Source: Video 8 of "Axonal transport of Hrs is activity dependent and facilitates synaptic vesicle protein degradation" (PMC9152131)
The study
The authors film fluorescently tagged Hrs, an early component of the ESCRT protein-degradation pathway, in axons of cultured rat hippocampal neurons. They test whether neuronal firing affects its movement and whether particular kinesin motors are involved.

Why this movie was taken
It is one of a set of four comparing a control shRNA with an shRNA against the kinesin KIF13A, each with vehicle or with drug. Here neurons express EGFP-Hrs (bright on dark, single greyscale channel) plus the scrambled control shRNA (shCtrl), and were treated for 2 h with bicuculline and 4-aminopyridine (Bic/4AP), which increase action potential firing. Neurons were about 13–15 days in vitro, in microfluidic chambers that isolate axons from cell bodies. Single panel; the soma is off to the right, so rightward is towards the cell body. Epifluorescence, 40× objective, one frame every 5 s, 50 frames, printed clock 0 to 245 sec. No scale bar in the frames.

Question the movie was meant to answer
In a control-shRNA axon after 2 h of Bic/4AP, which EGFP-Hrs puncta move or stay in place, and in which direction?

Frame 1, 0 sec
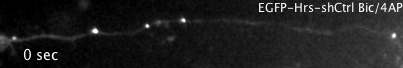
This is one axon of a cultured hippocampal neuron, running from its distal side toward the soma beyond the right edge. Its EGFP-Hrs is present both as a faint cytosolic pool that traces the shaft and as concentrated puncta. Hrs, with its partner STAM, forms ESCRT-0. From other work, it binds PI3P on early endosomes through its FYVE domain, gathers ubiquitinated membrane proteins and recruits the later ESCRTs, which build multivesicular bodies bound for lysosomes. The puncta are therefore probably Hrs-coated endosomes, though overexpressed Hrs can also cluster.

Axonal microtubules point their plus ends away from the soma, so kinesins such as KIF13A would carry this cargo outward and dynein would return it. Bicuculline blocks GABA-A inhibition and 4-aminopyridine blocks potassium channels, so these neurons should have been firing heavily for two hours. The scrambled shRNA should leave KIF13A intact, so the movie tests whether Hrs carriers move under high activity, and which way.

At 0 sec the axon carries five clear puncta: four in its distal half, one of them small and farthest from the soma, and one alone near the soma-ward end. Long stretches between them hold only diffuse Hrs. One frame cannot show which carriers are engaged with motors and which are parked.

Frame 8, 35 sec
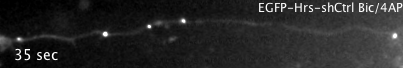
The brightest Hrs carrier, second from the distal end, is engaged with motors: it barely shifts for the first 5 sec, runs toward the soma with its fastest stretch between about 10 and 25 sec, then reverses and gives back about a third of that distance by 35 sec. The sustained run suggests dynein pulling toward microtubule minus ends. The turnaround suggests that a kinesin on the same endosome took over, though slippage or elastic recoil is possible, and this movie cannot identify the motor.

The small distal-most carrier creeps soma-ward in short steps. The third jitters in place, then makes a small soma-ward step in the last 5 sec, too brief to call a run. The fourth and the soma-ward one stay put, perhaps tethered or held by balanced motors. Neighbours in one axon thus behave differently, so heavy firing has not mobilised every Hrs carrier; net movement so far is retrograde.

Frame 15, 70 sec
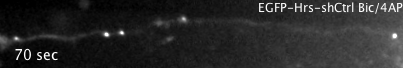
The third Hrs carrier now makes a sustained anterograde run, reversing the small soma-ward step it took just before 35 sec. It moves fastest in the first 15 sec, then slows to a creep by 60 to 70 sec, having closed about two thirds of its gap to the brightest carrier. Steady outward travel along plus-end-out microtubules points to a kinesin. KIF13A should be intact here and is a candidate, but this movie cannot identify the motor. The slowing could reflect motors detaching, dynein opposing them or local crowding.

The brightest carrier drifts slightly distally until 60 sec, so its earlier reversal did not become a long outward run. It then turns and heads soma-ward again through 65 and 70 sec, by nearly its own width, while its neighbour is still closing in from the other side. Dynein probably re-engaged, though release from a tether is possible. The distal-most carrier gives back about half of its earlier soma-ward creep, while the fourth and the soma-ward one remain parked.

The two closest carriers are still separate, with no sign of fusion. The puncta blur and sharpen from frame to frame, so brief dimming is probably focus change, not Hrs leaving endosomes. Under heavy firing, this axon therefore supports Hrs transport in both directions.

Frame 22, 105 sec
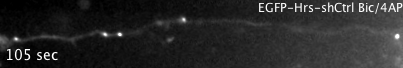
The brightest Hrs carrier completes a second back-and-forth excursion. It continues the soma-ward movement it began at 60 sec, gets farthest at about 85 sec, holds nearby until 95 sec, then returns distally by 105 sec to slightly beyond its position at 70 sec. The excursion covers about half the distance of its first run, at a slower pace. Two reversals fit dynein and kinesin alternating on one endosome, although recoil from an elastic tether could look similar.

Its neighbour, the third carrier, continues its slow anterograde creep, probably weakly driven or opposed. Together these movements narrow the gap between them and then reopen it. The two therefore approach without fusing or becoming locked together. The brightest carrier has also lost at least a third of its initial EGFP-Hrs signal by 100 sec in sharp frames, whereas its neighbour and the nearby shaft have not dimmed. Hrs may be leaving that endosome.

The soma-ward carrier, parked until now, inches toward the soma by less than its own width. Because the distal-most and fourth carriers hold their positions, this is not drift of the whole field. It is probably slow or intermittent dynein-driven movement. Heavy firing thus coexists with parked, creeping and reversing Hrs carriers here, and no long run occurs in this interval.

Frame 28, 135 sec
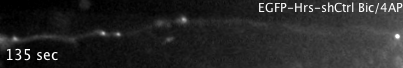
The third Hrs carrier fades while it creeps: between 105 and 130 sec it loses about a third of its EGFP-Hrs signal, comparing sharply focused frames. The shaft beside it and the distal-most, fourth and soma-ward carriers do not dim, so neither defocus nor uniform bleaching explains this well. Hrs leaving the endosome is plausible, since its membrane binding is reversible in other work, but one channel cannot show that. The frame-to-frame dimming shared by the distal carriers, as at 125 and 135 sec, is defocus.

Three carriers in the distal part of the axon now make a slow, small anterograde creep, and none makes a long run. The brightest one continues the distal return that ended its last excursion, mostly between 110 and 115 sec, then nearly stalls. The third creeps outward at a similar pace, so the two keep roughly the same gap. The distal-most carrier also inches outward, most clearly between the sharp frames at 105, 115 and 130 sec.

The fourth carrier holds its place and the soma-ward one stops inching, so the whole field is not drifting. The small side spur between the distal-most and brightest carriers also stays put, which argues against a sliding shaft. Weak or intermittent kinesin pulling, held back by dynein or tethers, would probably produce such creep.

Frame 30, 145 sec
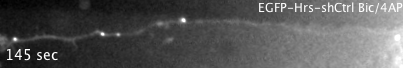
All five Hrs carriers are effectively parked for these 10 sec. The slow outward creep of the three distal carriers has paused: the brightest one wavers by no more than the jitter between neighbouring frames, and its gap to the third is unchanged. The fourth and the soma-ward carriers also hold position. Pausing is common for axonal endosomes; about 60% of carriers of the later ESCRT protein CHMP2b were stationary in hippocampal axons with or without Bic/4AP (PMC11871287). The pause probably reflects motors that are detached, balanced against each other or held by a tether, and this movie cannot separate these. With neurons still under Bic/4AP, it fits intermittent rather than continuous motor engagement.

The brightening toward the soma should not be read as Hrs arriving or being recruited. It starts weakly at 140 sec, while the distal axon is still blurred, and by 145 sec the background has more than doubled well outside the axon. The axon's own signal above that background has not risen. Stray or out-of-focus light from the soma side is therefore likelier than a focus shift, and it makes the soma-ward carrier's brightness unreliable.

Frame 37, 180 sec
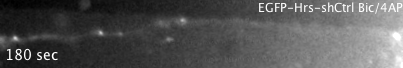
The Hrs carriers remain almost parked, and the brightest one only rocks in place. It shifts slightly distally by 155 sec, drifts most of the way back by 170 sec, then shifts distally again by 175 sec. Each movement is less than about one punctum's width. The distal-most carrier holds still meanwhile, so the axon as a whole is probably not sliding. Such rocking could come from opposing motors on a tethered endosome or from diffusion on a slack tether, and this movie cannot tell which.

The third carrier stays put until 175 sec. Its small soma-ward displacement at 180 sec falls in a blurred frame, so it is not yet a run, although its gap to the brightest carrier has widened. The fourth and soma-ward carriers make no directed movement.

The dips at 150 and 180 sec are defocus, and the distal-most, brightest and fourth carriers recover after 150 sec. The third carrier does not: even in sharp frames it keeps fading, and by 160 to 170 sec it holds less than half the EGFP-Hrs signal it had at 105 sec. That carrier-specific decline is compatible with Hrs leaving one endosome while its neighbours keep theirs, though this is not proven. Transport remains intermittent despite Bic/4AP, with the long runs confined so far to the first 70 sec.

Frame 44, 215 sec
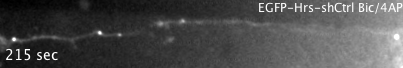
The fourth Hrs carrier, parked and steadily bright until now, loses its signal. Comparing the sharply focused frames, it is somewhat weaker at 200 sec and down by about half at 215 sec relative to 185 sec. The shaft around it and the static swelling just distal to it stay sharp and no dimmer at 215 sec, and the distal-most carrier does not dim either. Local defocus and bleaching therefore fit poorly; Hrs leaving this endosome is more likely, but a single channel cannot prove it. The carrier also shifts distally by less than its own width at 200 sec and then returns, so it fades in place and is not carried away.

The other carriers make only small movements. In the sharp frames, the distal-most one creeps outward by less than its own width between 185 and 215 sec, and the brightest one ends very slightly distal. The third remains at its soma-ward position in focus at 185 and 200 sec, so its displacement at 180 sec was probably a real small step. It gives some of that back by 215 sec, stepping distally. Weak, alternating dynein and kinesin pulling, or motion on a slack tether, could produce this.

The soma-ward carrier stays parked; its changing outline follows focus and is not endosome tubulation or division.

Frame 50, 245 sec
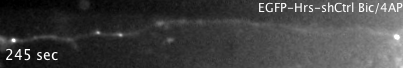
The fourth Hrs carrier finishes fading in place: at 230 sec only a weak remnant is left, and by 240 sec no punctum stands out from the shaft. The shaft there and the swelling next to it are sharp at both times, and no punctum is seen leaving. This fits Hrs dissociating from, or dispersing off, the endosome better than focus or bleaching, although the endosome itself is unlabelled and may still be there.

The brightest carrier makes one more short anterograde step, slightly less than its own width, between 225 and 230 sec, then holds. This is probably a brief kinesin pull, though tether recoil is possible. It loses about a third of its signal from 215 to 245 sec. The third carrier barely moves but regains some signal by 240 to 245 sec, so the Hrs on a carrier may rise as well as fall, with residual focus differences also possible. The gap between the two widens, again without fusion. The distal-most and soma-ward carriers stay parked, and the distal-most stays bright.

Over the whole movie, this active axon shows one fast retrograde run with a reversal, one sustained anterograde run, and otherwise smaller excursions, pauses and creeping. Whether firing or KIF13A drives these movements requires many axons from the vehicle and knockdown conditions.

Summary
EGFP-Hrs marks puncta, probably early endosomes where ESCRT-0 gathers ubiquitinated cargo, and also a diffuse pool in the axon. Axonal microtubules point plus ends outward, so kinesins would move these carriers distally and dynein would return them to the soma.

After 2 h of Bic/4AP, the five clear carriers behaved independently. The brightest ran toward the soma, fastest at about 10–25 sec, then gave back a third of that distance by 35 sec. The third ran distally, fastest at about 35–50 sec, and slowed to a creep by 70 sec. The brightest made a second soma-ward excursion, about half as long, at 60–105 sec and crept distally to 135 sec. Afterwards the carriers mostly paused, rocked or took short steps, including a distal step by the brightest at 225–230 sec. The distal-most carrier only crept back and forth, and the soma-ward one inched toward the soma at about 70–105 sec.

Three carriers also lost EGFP-Hrs signal at different times: the brightest gradually to about 130 sec and again after 215 sec, the third at about 105–170 sec with a partial return at the end, and the fourth from about 200 sec until it vanished in place by 240 sec.

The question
The third carrier shows the only large net displacement, and it is anterograde (frames 35–70 sec, retained at 245). The brightest is bidirectional: retrograde at 5–25 sec, then reversing twice and creeping outward until it ends only slightly soma-ward of its start (compare 0, 70, 85 and 245 sec). The distal-most carrier ends near its start, the soma-ward one ends slightly closer to the soma, and the fourth stays in place while visible.

The movie answers the question clearly for the large runs and partly for the small movements, which approach the jitter and defocus. Later work from the same group reports that activity increases bidirectional and anterograde Hrs movement (PMC11871287), and both types occur here. However, the matching vehicle axon also contains a distal run. Five carriers in one axon cannot establish a directional bias, an effect of firing or a role for KIF13A.

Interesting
1. The brightest carrier returns almost to its starting site, where the shaft has a faint kink or swelling. A local anchor, perhaps at a presynaptic bouton, could hold or recapture it. In hippocampal axons another endosomal carrier, the TrkB amphisome, stops preferentially at active boutons (PMC6884526). For Hrs here this is a guess, since one return could be chance. Co-imaging a synaptic vesicle marker over longer movies would test it.

2. The fourth punctum disappears while the shaft and swelling beside it stay sharp, and the third and brightest fade at other times. The shaft and distal-most carrier do not fade, and stationary carriers in the vehicle movie barely dim over the same time, so focus and uniform bleaching explain this poorly. Hrs may be leaving individual endosomes, perhaps as they mature; acid quenching is unlikely because Hrs sits on the cytosolic face. Z-stacks with a second endosome marker and FRAP would test this.

3. The third carrier runs toward the brightest one, slows and never fuses with it within 245 sec. Local crowding, a shared microtubule obstacle or simple motor detachment could stop it. The stop is clear but its cause is not. Imaging microtubules and Rab5 with Hrs, and scoring many approaches, would test this.

